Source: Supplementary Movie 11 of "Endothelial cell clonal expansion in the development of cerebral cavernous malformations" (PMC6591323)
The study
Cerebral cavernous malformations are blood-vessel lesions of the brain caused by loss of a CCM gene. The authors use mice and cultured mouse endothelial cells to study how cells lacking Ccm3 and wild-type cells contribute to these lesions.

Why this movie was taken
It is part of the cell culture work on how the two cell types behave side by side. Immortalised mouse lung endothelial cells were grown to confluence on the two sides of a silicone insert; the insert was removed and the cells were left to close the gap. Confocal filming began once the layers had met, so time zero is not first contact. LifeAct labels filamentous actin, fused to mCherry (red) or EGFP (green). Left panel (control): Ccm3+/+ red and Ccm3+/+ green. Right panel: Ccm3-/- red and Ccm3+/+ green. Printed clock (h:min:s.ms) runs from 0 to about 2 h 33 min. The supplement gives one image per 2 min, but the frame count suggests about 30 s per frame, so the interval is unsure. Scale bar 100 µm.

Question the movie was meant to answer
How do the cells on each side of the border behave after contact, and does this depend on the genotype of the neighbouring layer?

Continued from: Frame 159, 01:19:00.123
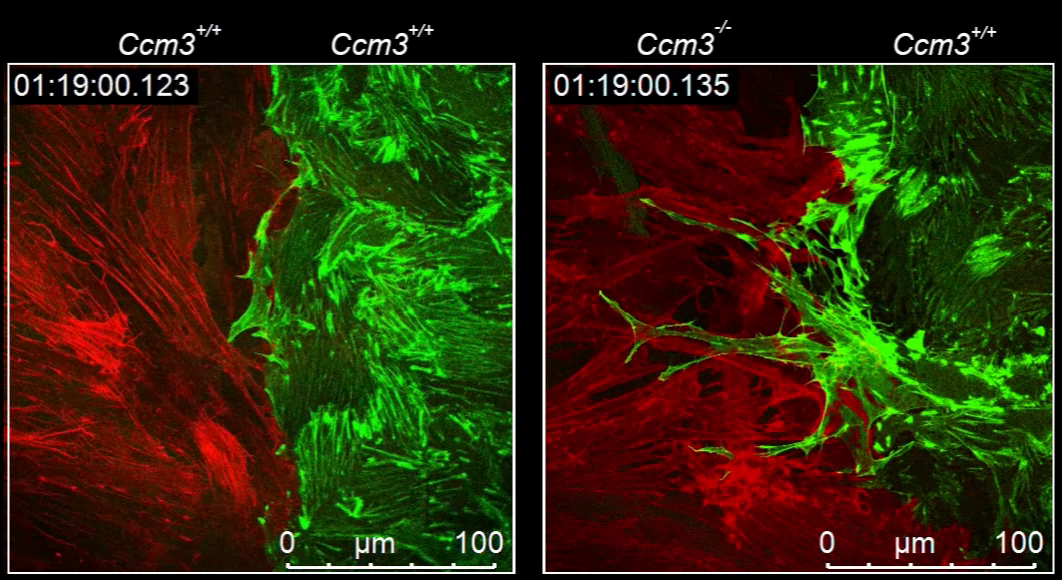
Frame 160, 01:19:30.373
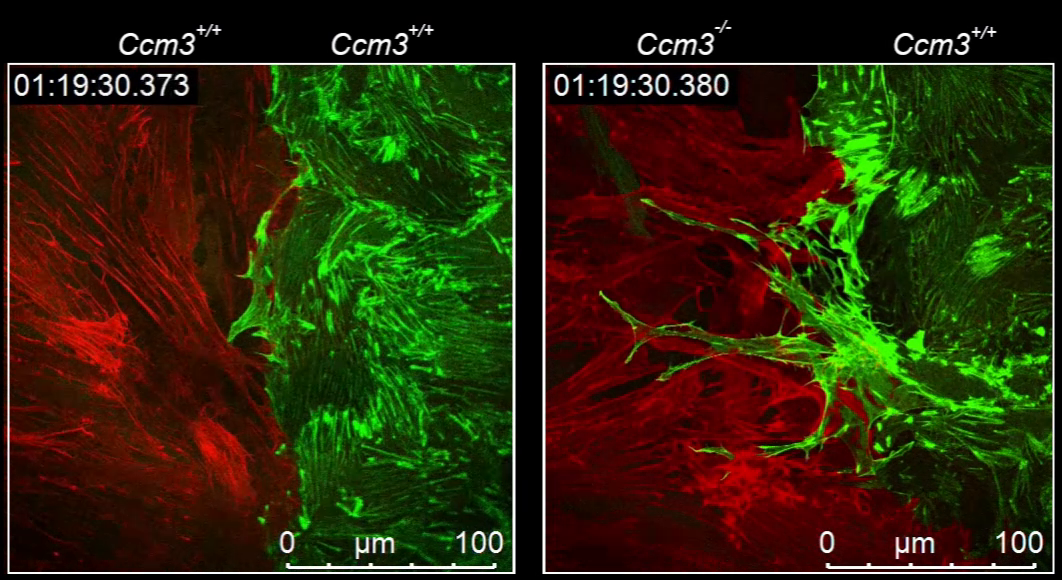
Neither border visibly moves in these 30 seconds. At the control front, the LifeAct-EGFP cells keep their longest spike, the smaller spikes below it and the stress fibres behind. The neighbouring mCherry cells keep the course of their long bundles, but their signal dims and softens across the sheet, too uniformly and quickly to read as stress fibre disassembly.

The mCherry-positive pocket behind the EGFP edge becomes fainter along with the rest of the sheet but keeps its outline, so the overlap between the two wild-type sheets probably persists.

In the Ccm3-/- layer, the wild-type processes keep their tips, side branches and stalks, so the slight slip of the middle tip has not become a recoil. The new process growing from the hub also holds its reach; at its recent pace of about 1 µm per minute a further step would barely be resolved. Adhesions probably still hold the processes against actomyosin tension.

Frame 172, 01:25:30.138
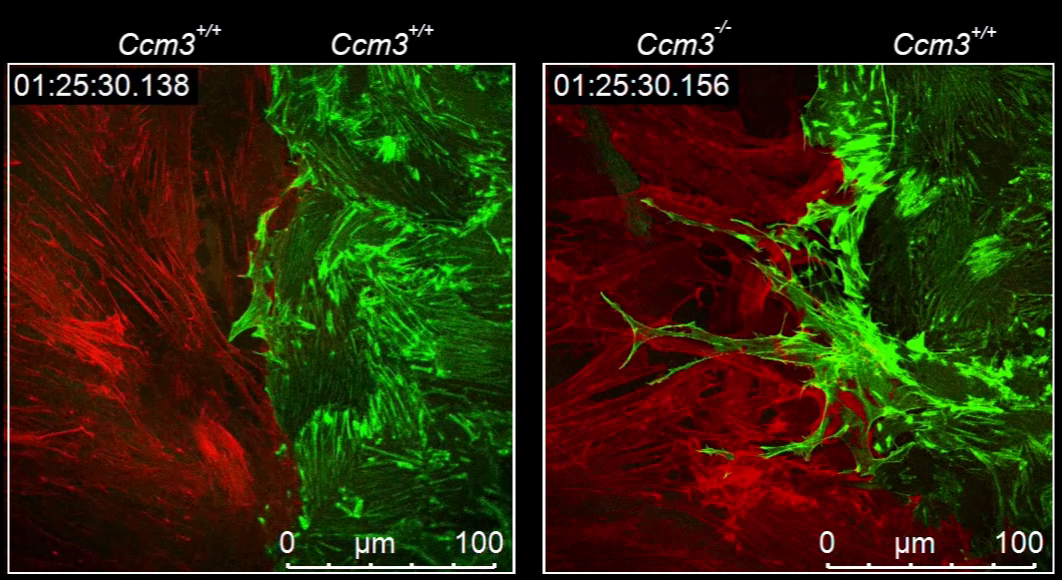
The wild-type cells now advance by several branches at once. The new process from the hub reaches several micrometres deeper into the Ccm3-/- layer and stretches into a tapering arm that approaches the upper process. In the middle process, the opposing arm of the fork lengthens by about 3 µm and the thin side branch below by 5 to 6 µm, while the leading tip holds or slips by about 1 µm. Neighbouring branches probably assemble actin semi-independently, so the cells probe several directions from one anchored hub.

The faint outer end of the lower process looks a few micrometres shorter, although weak signal could hide its tip. The upper tip and older stalks stay put. The mutant cells' dark patch below the middle process shrinks by nearly half, as if neighbouring mutant cells were re-spreading over it.

At the control border, the EGFP cells keep their longest spike and bulge, and the mCherry-positive pocket behind the edge persists without growing. Its persistence supports local interlocking of the two sheets, but not ongoing invasion.

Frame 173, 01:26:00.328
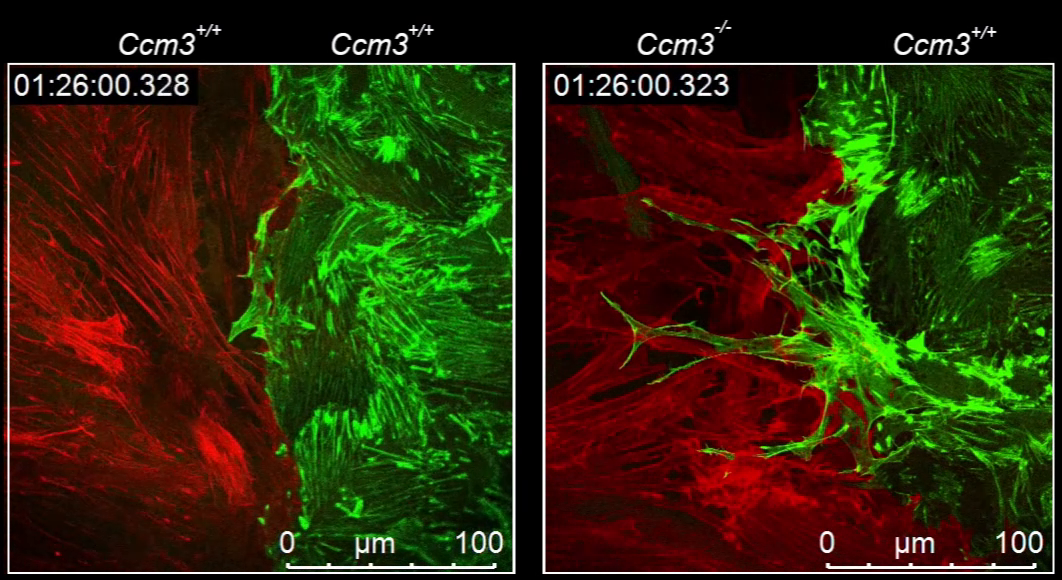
Neither border visibly moves in these 30 seconds. In the Ccm3-/- layer, the wild-type middle process keeps both arms of its fork and the side branch below, so the recent gains there have not been withdrawn. At the pace of those gains, under 1 µm per minute, a further step would be too small to resolve, so only a fast extension or recoil is ruled out.

In the control, the EGFP cells keep their longest spike, the bulge and the mCherry-positive pocket behind the edge. The short, thick actin bundles further back, many of them lined up along what are probably cell margins, also stay in place. Such bundles often end at focal adhesions in other cells, so they probably hold the sheet under steady tension, though LifeAct does not show the adhesions themselves.

Actin fibres look slightly crisper in both wild-type sheets of the control, but without changing course, which fits signal or focus variation better than new actin assembly.

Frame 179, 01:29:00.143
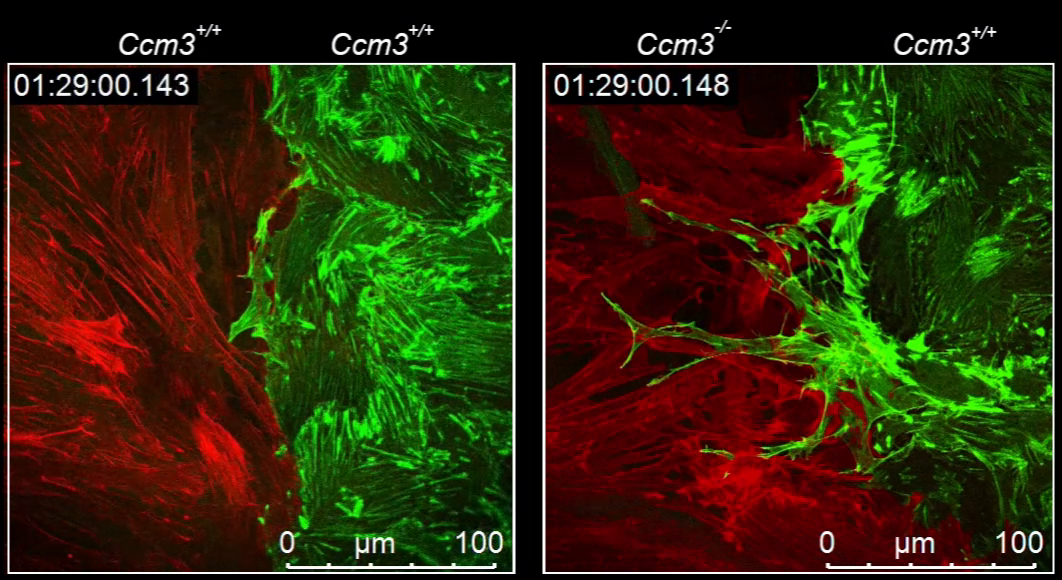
The wild-type cells hold their older processes inside the Ccm3-/- layer and inch the new one forward. The middle process keeps both arms of its fork and the longer side branch below, so those gains have now lasted through the whole interval. This favours adhesion-anchored branches over brief filopodial probing. The process growing from the hub gains only about 2 µm over three minutes, slower than before, and its narrow, bundled arm keeps pointing toward the upper process.

The upper tip, which has barely advanced since filming began, lies against the faint LifeAct-EGFP band. The band dims where an mCherry bundle of a mutant cell crosses it, then continues about 20 µm past the tip and ends in a broader, ruffled front. It moves as one body and lacks strong mCherry signal, so it is probably a weakly labelled wild-type cell migrating through the layer, overlapped in part by a mutant cell. The tip was already still before the band reached it, so the band is unlikely to have caused the stall.

The control front keeps its spikes, mCherry-positive pocket and stress fibres, still without long branches.

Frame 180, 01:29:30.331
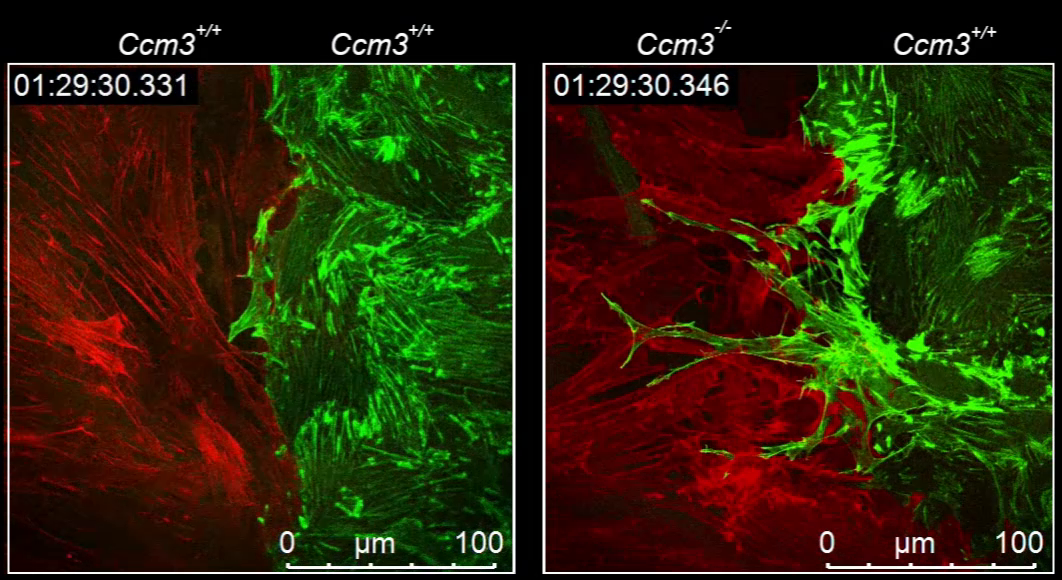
Neither border visibly moves in these 30 seconds. In the Ccm3-/- layer, the wild-type cells keep all three processes, including both arms of the middle fork and the side branch below it, so only a fast extension or recoil is ruled out.

In the control, the EGFP cells hold the bulge at mid-border, which tapers to a point against a long mCherry stress fibre bundle. Its inward-curved edges are typical of cell margins pulled taut between adhesion points in other adherent cells, so the bulge is probably an anchored corner under tension rather than a spreading lamella. Its tip may be attached to the substrate or to the mCherry neighbour; LifeAct cannot tell which. The thin spikes beside it and the mCherry-positive pocket behind it also persist.

The mCherry stress fibres look fainter and softer but keep their course, which fits signal or focus fluctuation better than actin disassembly.

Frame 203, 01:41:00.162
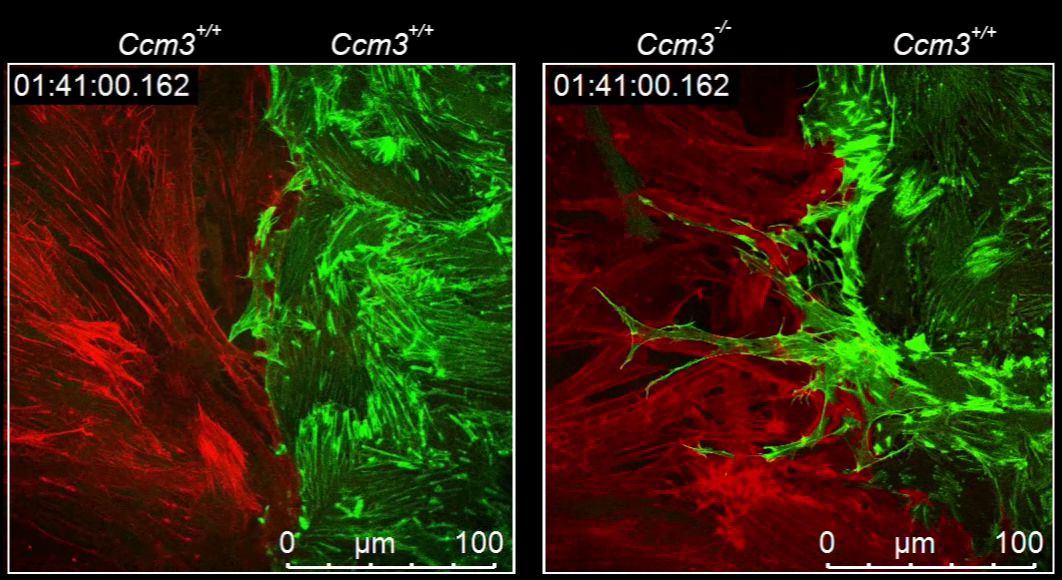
The wild-type cells push further into the Ccm3-/- layer at several tips, with the process growing from the hub in the lead. It extends by about 8 µm in 12 minutes, thins into a long arm of parallel actin bundles and now lies close below the upper process. The middle process's leading branch gains 3 to 4 µm late in the interval, which ends its pause, and the side branch below lengthens by a few micrometres. The lower process reaches perhaps 7 µm further, so the shortening noted there earlier was either temporary or a tip lost in weak signal.

The older forks and thick stalks hardly shift, so the tips probably advance by local actin assembly beyond adhesions that hold the cell bodies. Gains at several tips argue against a limited actin supply shared among branches. At the same time, the wild-type actin mesh behind the upper process thins and mutant cells fill part of that space, so the border is being rearranged in both directions.

In the control, the EGFP cells keep the tapered bulge, short spikes and mCherry-positive pocket without advancing. The mCherry stress fibres become sharper along unchanged courses, in line with the earlier signal or focus fluctuations rather than new assembly.

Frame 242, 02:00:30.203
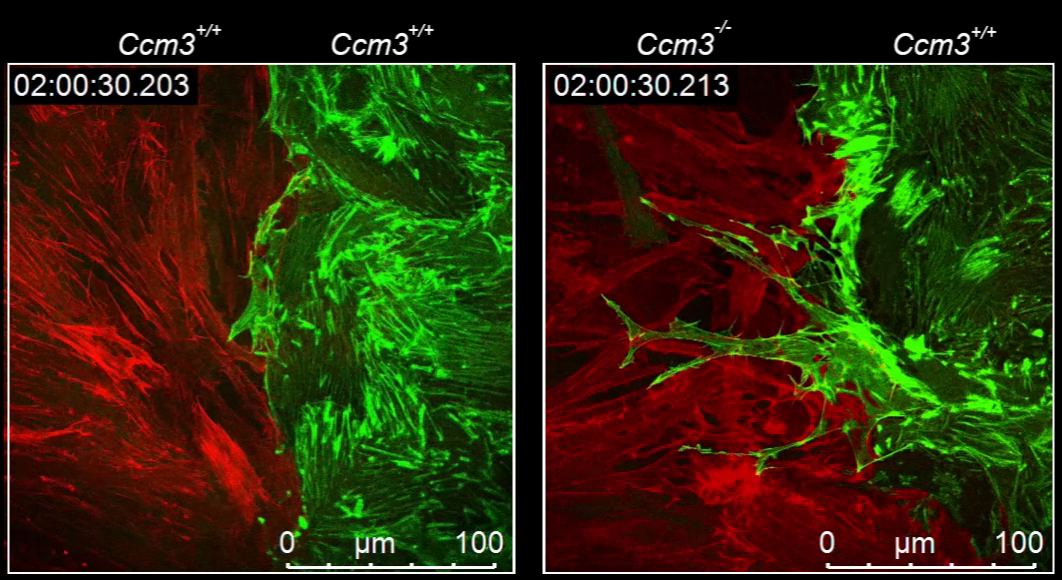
The wild-type cells drive the process from the hub deep into the Ccm3-/- layer, about 16 µm further in 20 minutes, so that it now runs alongside the upper process as a long bundled arm. As it extends, the hub behind it opens into a looser, mesh-like area, leaving the strongest bundles in an oblique band along its rear edge. Short projections along the base's lower margin become broader and more branched. The hub's actin may be redistributed as tension shifts toward the new arm, but that link is a guess.

The middle process's leading tip slips back by about 4 µm, losing its last gain, but without recoil, so adhesions probably still hold the stalk. Its side branch thickens near the end. On the lower process a spur turns away from the main axis and lengthens by about 9 µm, while the faint old tip gains a few micrometres.

The faint LifeAct-EGFP band beyond the upper tip spreads into a broad fan, like a lamella. Beneath the base, mutant cells show a clearer rounded actin outline around a darker area, although LifeAct cannot prove a gap.

The control border keeps its tapered bulge, while the lower mCherry-positive pocket closes and the upper one narrows, so interlocking there is not deepening.

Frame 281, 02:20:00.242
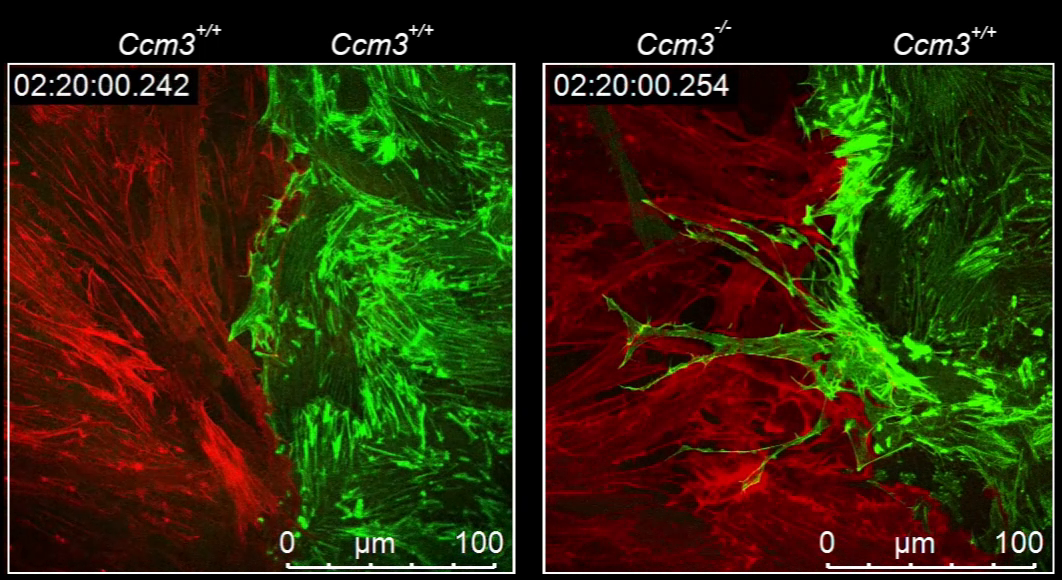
The wild-type cells extend several branches into the Ccm3-/- layer while the main leading tip of the middle process keeps its reach. The arm from the hub gains about 10 µm more and its branched front comes up against the outer part of the upper process. The spur on the lower process grows steadily into a thicker, forked branch about 10 µm longer, and the side branch below the middle process gains about 12 µm as a thin thread. The lower process's faint old tip also reaches several micrometres further. Protrusion therefore proceeds on several branches at once, probably through local actin assembly and new adhesions.

At the base, the loosened hub refills with a dense actin mesh, and the short projections along its lower margin partly withdraw, so the earlier opening-up was remodelling rather than lasting disassembly. The bulk of the wild-type front does not follow. In the openings behind the upper process, mCherry-labelled mutant actin pushes further between the wild-type strands.

The rounded actin outline in the mutant layer stays traceable beneath the base, somewhat smaller, so it is a lasting structure, but whether it rings a gap, a cell margin or a nucleus is unknown.

The control front holds its tapered bulge without long branches.

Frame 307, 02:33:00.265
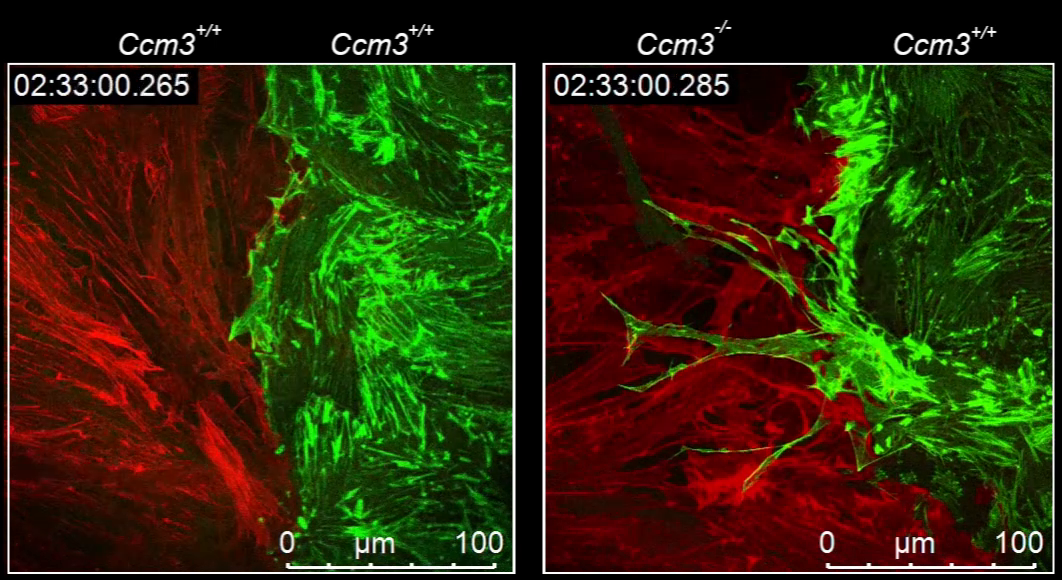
The wild-type cells end the recording anchored in the Ccm3-/- layer, mainly consolidating what they have extended. The arm from the hub stops at the outer part of the upper process, where the two touch or cross, and its stem thins toward the hub. The middle process keeps both arms of its fork and its long side branch. The spur on the lower process gradually trades its forked end for a slimmer, single tip, without losing reach. Pruning minor filopodia around one actin bundle could produce this.

The exception is the faint LifeAct-EGFP band: its front sends an extension of nearly 20 µm past the meeting point of the two arms, the fastest advance in this interval. This supports a weakly labelled wild-type cell migrating on its own.

The rounded actin outline in the mutant layer remains beneath the base; whether it encloses a gap is unknown.

The control front keeps its tapered bulge without long branches. Across the movie, wild-type cells extend long, branching processes into mutant territory, while against wild-type cells they gain only a short bulge and a local advance of about 10 µm. This supports an effect of neighbour genotype, although there is one field per condition and the difference predates filming.

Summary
Endothelial cells advance by assembling actin at protruding tips, while adhesions resist actomyosin pull and contact with like neighbours usually restrains protrusion. At time zero, wild-type cells already hold an even front against wild-type cells, but send three long, branched processes into the Ccm3-/- layer. The middle tip gains about 24 µm by 01:14 in steps with pauses and one early retreat, then gives some back, ending roughly 20 µm ahead. Its side branch lengthens mainly after 01:14, the lower process gains about 35 µm and grows a new spur after 01:41, and the upper tip barely advances. The largest change at the front is a fourth process: from about 01:02 the actin hub between the upper and middle processes sends out an arm that extends nearly 60 µm by about 02:24, at about 0.7 µm per minute, and comes to lie along the upper process. Meanwhile the wild-type actin mesh behind the upper process thins, and mutant cells move into part of that space. The bulk of the wild-type front does not follow. The control front forms a tapered bulge that gains about 13 µm, mostly between 00:25 and 01:03, and creeps forward by about 10 µm beside it, without long branches. Adhesion and tension are inferred; LifeAct shows only actin.

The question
The movie answers this partly. Wild-type cells behave differently depending on the neighbour: long processes persist, branch and arise anew inside the Ccm3-/- layer (00:00, 01:14, 02:00, 02:33), whereas wild-type cells facing wild-type cells advance locally and compactly, with short spikes. Mutant cells keep stress fibres and send no obvious long processes into wild-type territory, but they fill spaces that wild-type cells vacate by roughly 10 µm, so the border shifts both ways. A dark patch among the mutant cells widens until about 01:10 and then closes while invasion continues, so advance does not follow from gaps opening there. This fits an effect of neighbour genotype. However, the difference predates filming, each condition has one field, and there is no mutant–mutant border or label swap. The movie shows neither the cause nor whether processes run over, under or between mutant cells, and it shows no mass invasion.

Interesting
First, a faint, isolated LifeAct-EGFP band inside the mutant layer advances its front by about 60 µm, meeting the upper tip near 00:35 and passing it (00:00 to 02:33). It is probably a weakly labelled migrating wild-type cell. I am fairly sure of the movement, less of its identity. The tip stalled before the band reached it, so the band is unlikely to have caused the stall. Nuclear labels and z-stacks would test this.

Second, branches from one wild-type hub advance at different times, suggesting local control of actin and adhesion. I am moderately sure. Imaging paxillin with LifeAct, and inhibiting Arp2/3 or formins locally, would test it.

Third, the fourth process grows toward the upper one and stops where they meet, while the hub behind it loosens and then refills with actin. It may follow the same track between mutant cells, or be guided by contact with the other arm. The growth is certain, the guidance a guess. Labelling mutant cell borders, and cutting the upper process by laser before the new arm arrives, would test it.

